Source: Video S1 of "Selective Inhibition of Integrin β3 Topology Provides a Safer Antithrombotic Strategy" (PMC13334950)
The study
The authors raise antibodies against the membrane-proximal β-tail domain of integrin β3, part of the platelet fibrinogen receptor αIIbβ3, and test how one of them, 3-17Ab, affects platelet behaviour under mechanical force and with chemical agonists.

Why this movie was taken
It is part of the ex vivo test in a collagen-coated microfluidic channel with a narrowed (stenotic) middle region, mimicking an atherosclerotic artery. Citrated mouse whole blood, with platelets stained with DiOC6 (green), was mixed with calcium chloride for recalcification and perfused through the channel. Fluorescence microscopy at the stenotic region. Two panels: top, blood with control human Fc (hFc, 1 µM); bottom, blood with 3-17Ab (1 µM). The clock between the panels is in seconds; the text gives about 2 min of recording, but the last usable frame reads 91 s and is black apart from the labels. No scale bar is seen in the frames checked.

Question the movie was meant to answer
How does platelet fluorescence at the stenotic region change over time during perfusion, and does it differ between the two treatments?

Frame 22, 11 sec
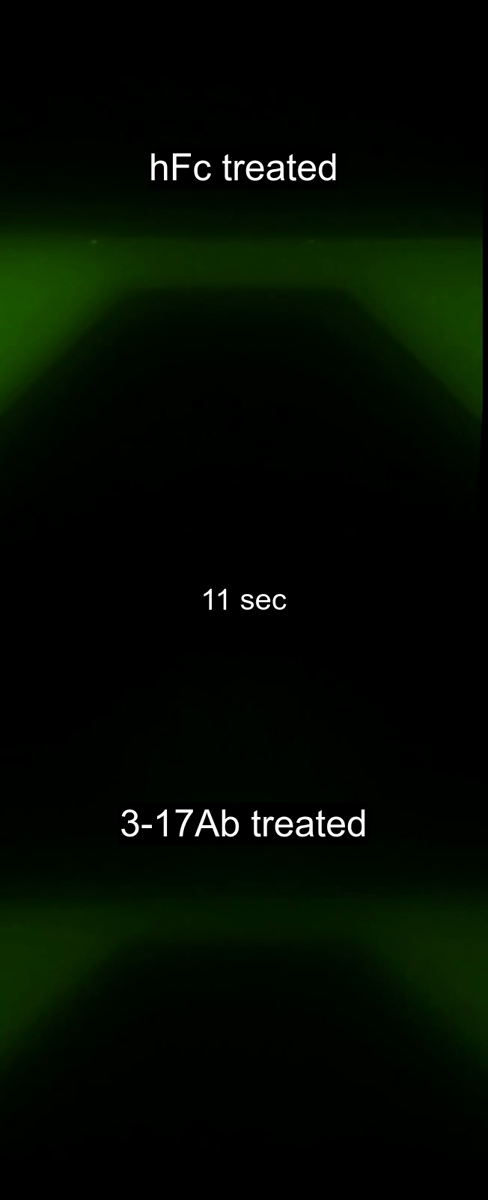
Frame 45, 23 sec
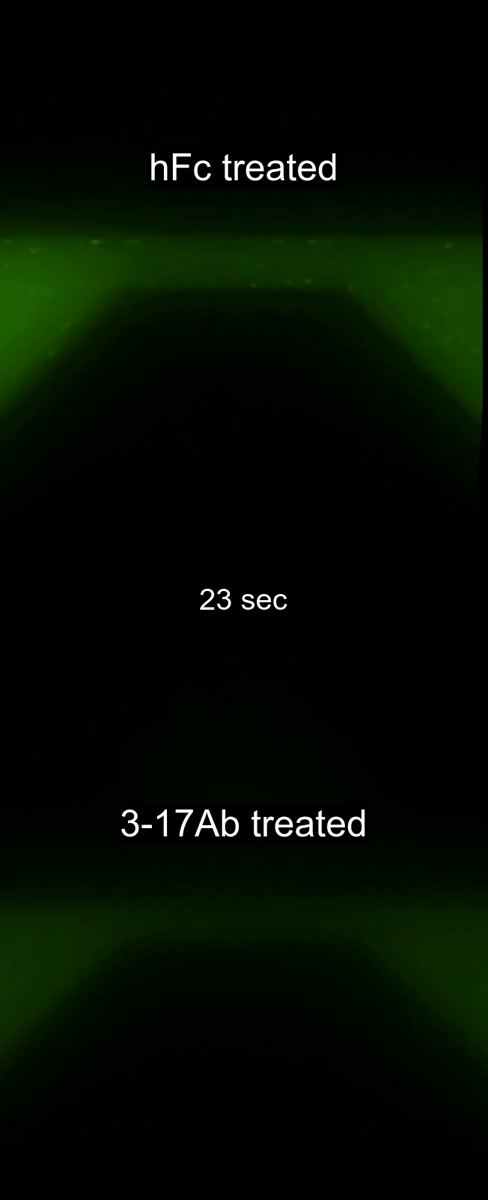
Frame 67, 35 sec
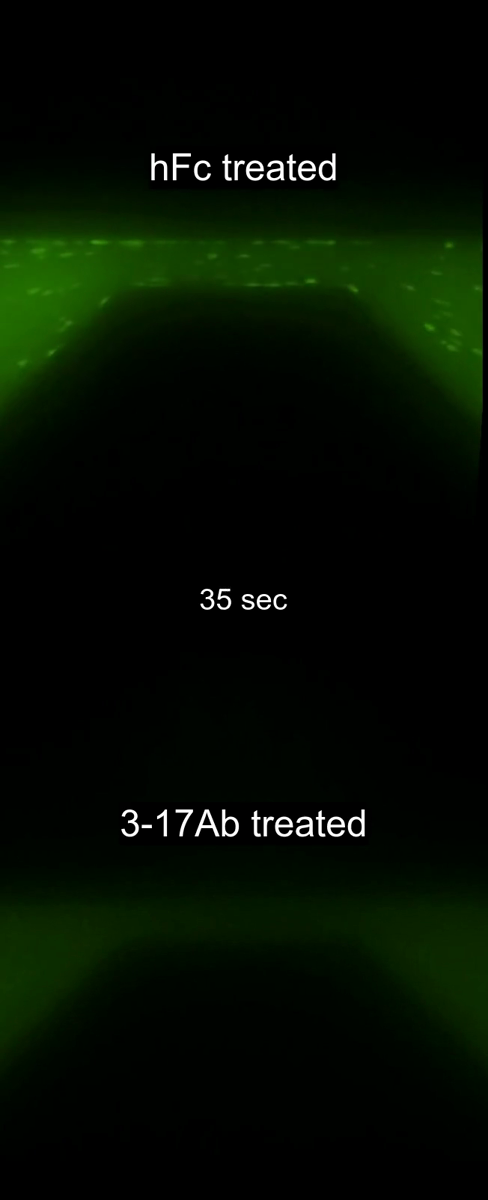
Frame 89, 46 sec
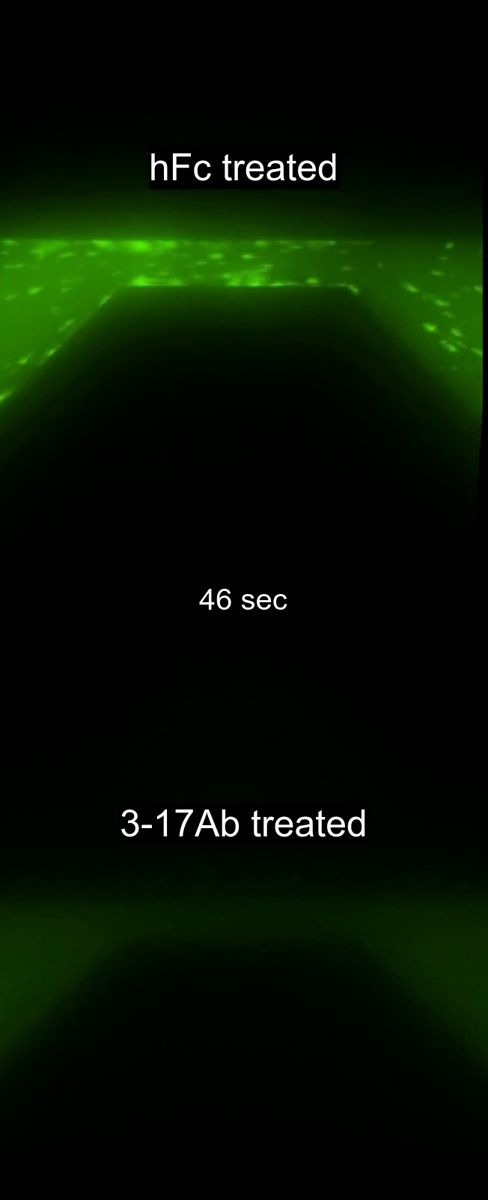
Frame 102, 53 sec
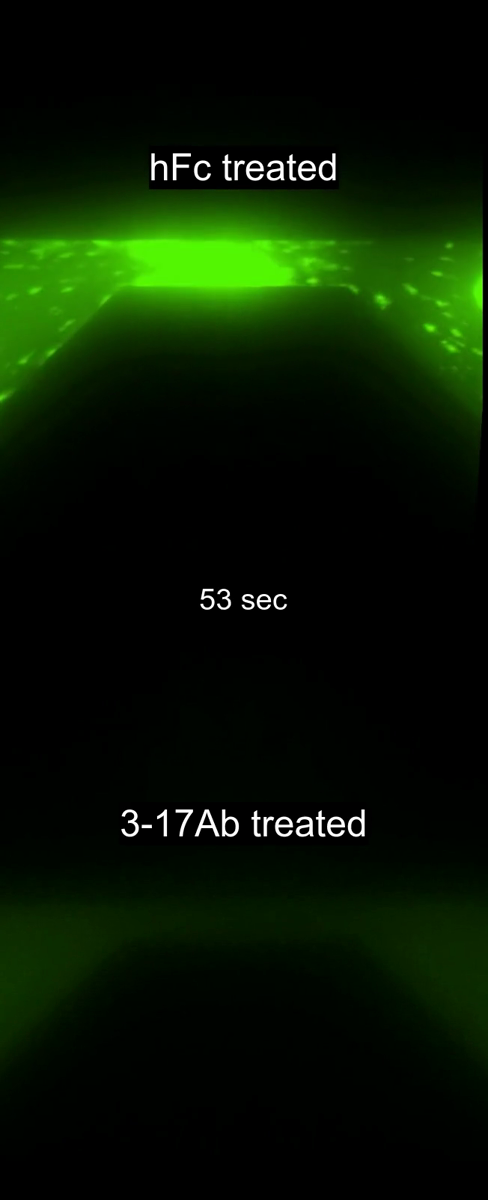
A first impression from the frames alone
3-17Ab blood lacks even the small early wall spots, not only the large thrombus. Frames: under hFc, fixed spots appear from about 11 s, are numerous by 23-35 s and then grow; under 3-17Ab no distinct spot appears up to 90 s and the haze stays smooth. Known: first capture on collagen under high shear relies largely on VWF-GPIbα, GPVI and α2β1, so a pure block of αIIbβ3 platelet-to-platelet bridging would be expected to leave single platelets or a patchy monolayer. Inference: the antibody may act earlier than bulk aggregation, on stable arrest or on force-dependent αIIbβ3 engagement with VWF or fibrinogen by the first platelets. Alternatively, single platelets are present but hidden by the dimmer, softer image, or this channel has poorer collagen, fewer platelets or different flow.

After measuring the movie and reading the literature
Missing early clot spots: panel too blurred
In one movie the antibody-treated channel shows no early bright spots, but that panel is dim and apparently out of focus enough that the control's early spots would probably be lost in it, so the clip cannot show whether the antibody stops the first platelets from sticking.

What could not be tested comes first. There is one movie, with one channel per treatment, no rinsed count, and no way to resolve single platelets. The focus difference between the panels is likely but not proven.

The visual difference is real. At one contrast threshold, control hFc rises from 0 spots to 12 by frame 45 and 34 by frame 67, while 3-17Ab stays at 0-1. The first reader suggested that the antibody acts on first arrest, before aggregation. That does not follow.

First, the control spots look like growing clusters. All 9 tracked spots brighten between frames 45 and 74, and 7 of 9 cover 17-30 pixels at frame 45. At an inferred 2 µm per pixel this is far more than one mouse platelet, although blur inflates it. Fewer clusters is the anti-aggregation effect the paper already plots (Fig 5D).

Second, early spots could probably not be seen in this panel. It is about half as bright, and 6 of 6 edge windows match best when hFc is blurred by 7-11 px. When the nine control spots, dimmed to match, were put into the 3-17Ab panel, 8 of 9 were found at frame 45 without blur, 4 of 9 at 2 px and none at 4 px or more. This is the reader's own refutation test, and it holds for the early spots if the blur is 4 px or more. Against this, separate edge fits did not confirm a difference, and at 3 px or less 8-9 of 9 spots should be visible by frame 60.

Third, a measure little affected by blur shows no early deficit: lumen brightness rises 20% in hFc and 18% in 3-17Ab by frame 35, about 19 s. It then diverges, 60% against 21% at frame 67. The later shortfall is therefore not only optical; it agrees with the paper's Fig 5C. Haze includes flowing cells, so this is not a count of adhesion.

The paper's other images do not show total absence as a rule. The one citrated 3-17Ab still, at 112 s, has spots along the upper wall. In heparinised blood the early 3-17Ab curves equal or slightly exceed control. Static adhesion is unchanged (Fig 5E). None of these counts early arrest under high shear in citrated blood, so a modest effect stays open at about 6%.

The nearest opened paper, PMC10443630, found that blood lacking or blocked for αIIbβ3 leaves a platelet monolayer without aggregates. Nothing here is established beyond that. A matched-focus, rinsed count would settle the rest.

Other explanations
A. 3-17Ab prevents first stable arrest (first reader), about 8%. For: 0 of 9 matched spots in 3-17Ab; brightness lower from about 24 s. Against: equal fractional rise to 19 s; Fig 5B wall spots; S9C,D early curves equal to or above hFc; Fig 5E static adhesion unchanged. None of these directly tests early arrest under high shear in citrated blood.
B. A channel difference in this run (staining, platelet count, collagen, flow), about 12% as main cause. For: half the haze from the first seconds. Against: the reported reduction holds as means over n=5 and n=4.
C. Optics adequate (blur 3 px or less), so clusters are truly absent by frame 60 and only unresolved single platelets adhere: pure anti-aggregation, about 10%. For: edge fits; later brightness divergence. Against: 6 of 6 local windows favour blur 7-11 px.

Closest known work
Nearest: PMC10443630 (passages opened): recalcified human blood over collagen at 1000/s; Glanzmann (αIIbβ3-lacking) or tirofiban-treated blood leaves a platelet monolayer without large thrombi. Same adhesion/aggregation split; differs in species, lower shear, no stenosis, resolved platelets and inhibitor. PMC13334950 (source, opened): same assay, reports reduced particles and proposes spared adhesion. PMC4109023 (passages opened): one Glanzmann patient, mainly reduced aggregation; deposition most reduced on VWF/fibrinogen. PMC9369275 (passages opened): less close. PMC3806794: abstract only. What is left as new: nothing established; early arrest at a stenosis under 3-17Ab remains unmeasured.

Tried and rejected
Loose spot thresholds (0.05-0.08) score tone steps and blocks before any spots exist. Upper-edge fits were too scattered to use and do not support a blur difference. A whole-panel blur fit (best 8 px, shallow) was replaced by local windows. JPEG in a check is only a proxy for the movie codec; injection did not model compression. My first draft said two- to eight-fold spot growth; corrected to 2.8-5.4x in 8 of 9, about 10x in one. Six searches showed no paper on early arrest with a β-tail antibody at a stenosis.

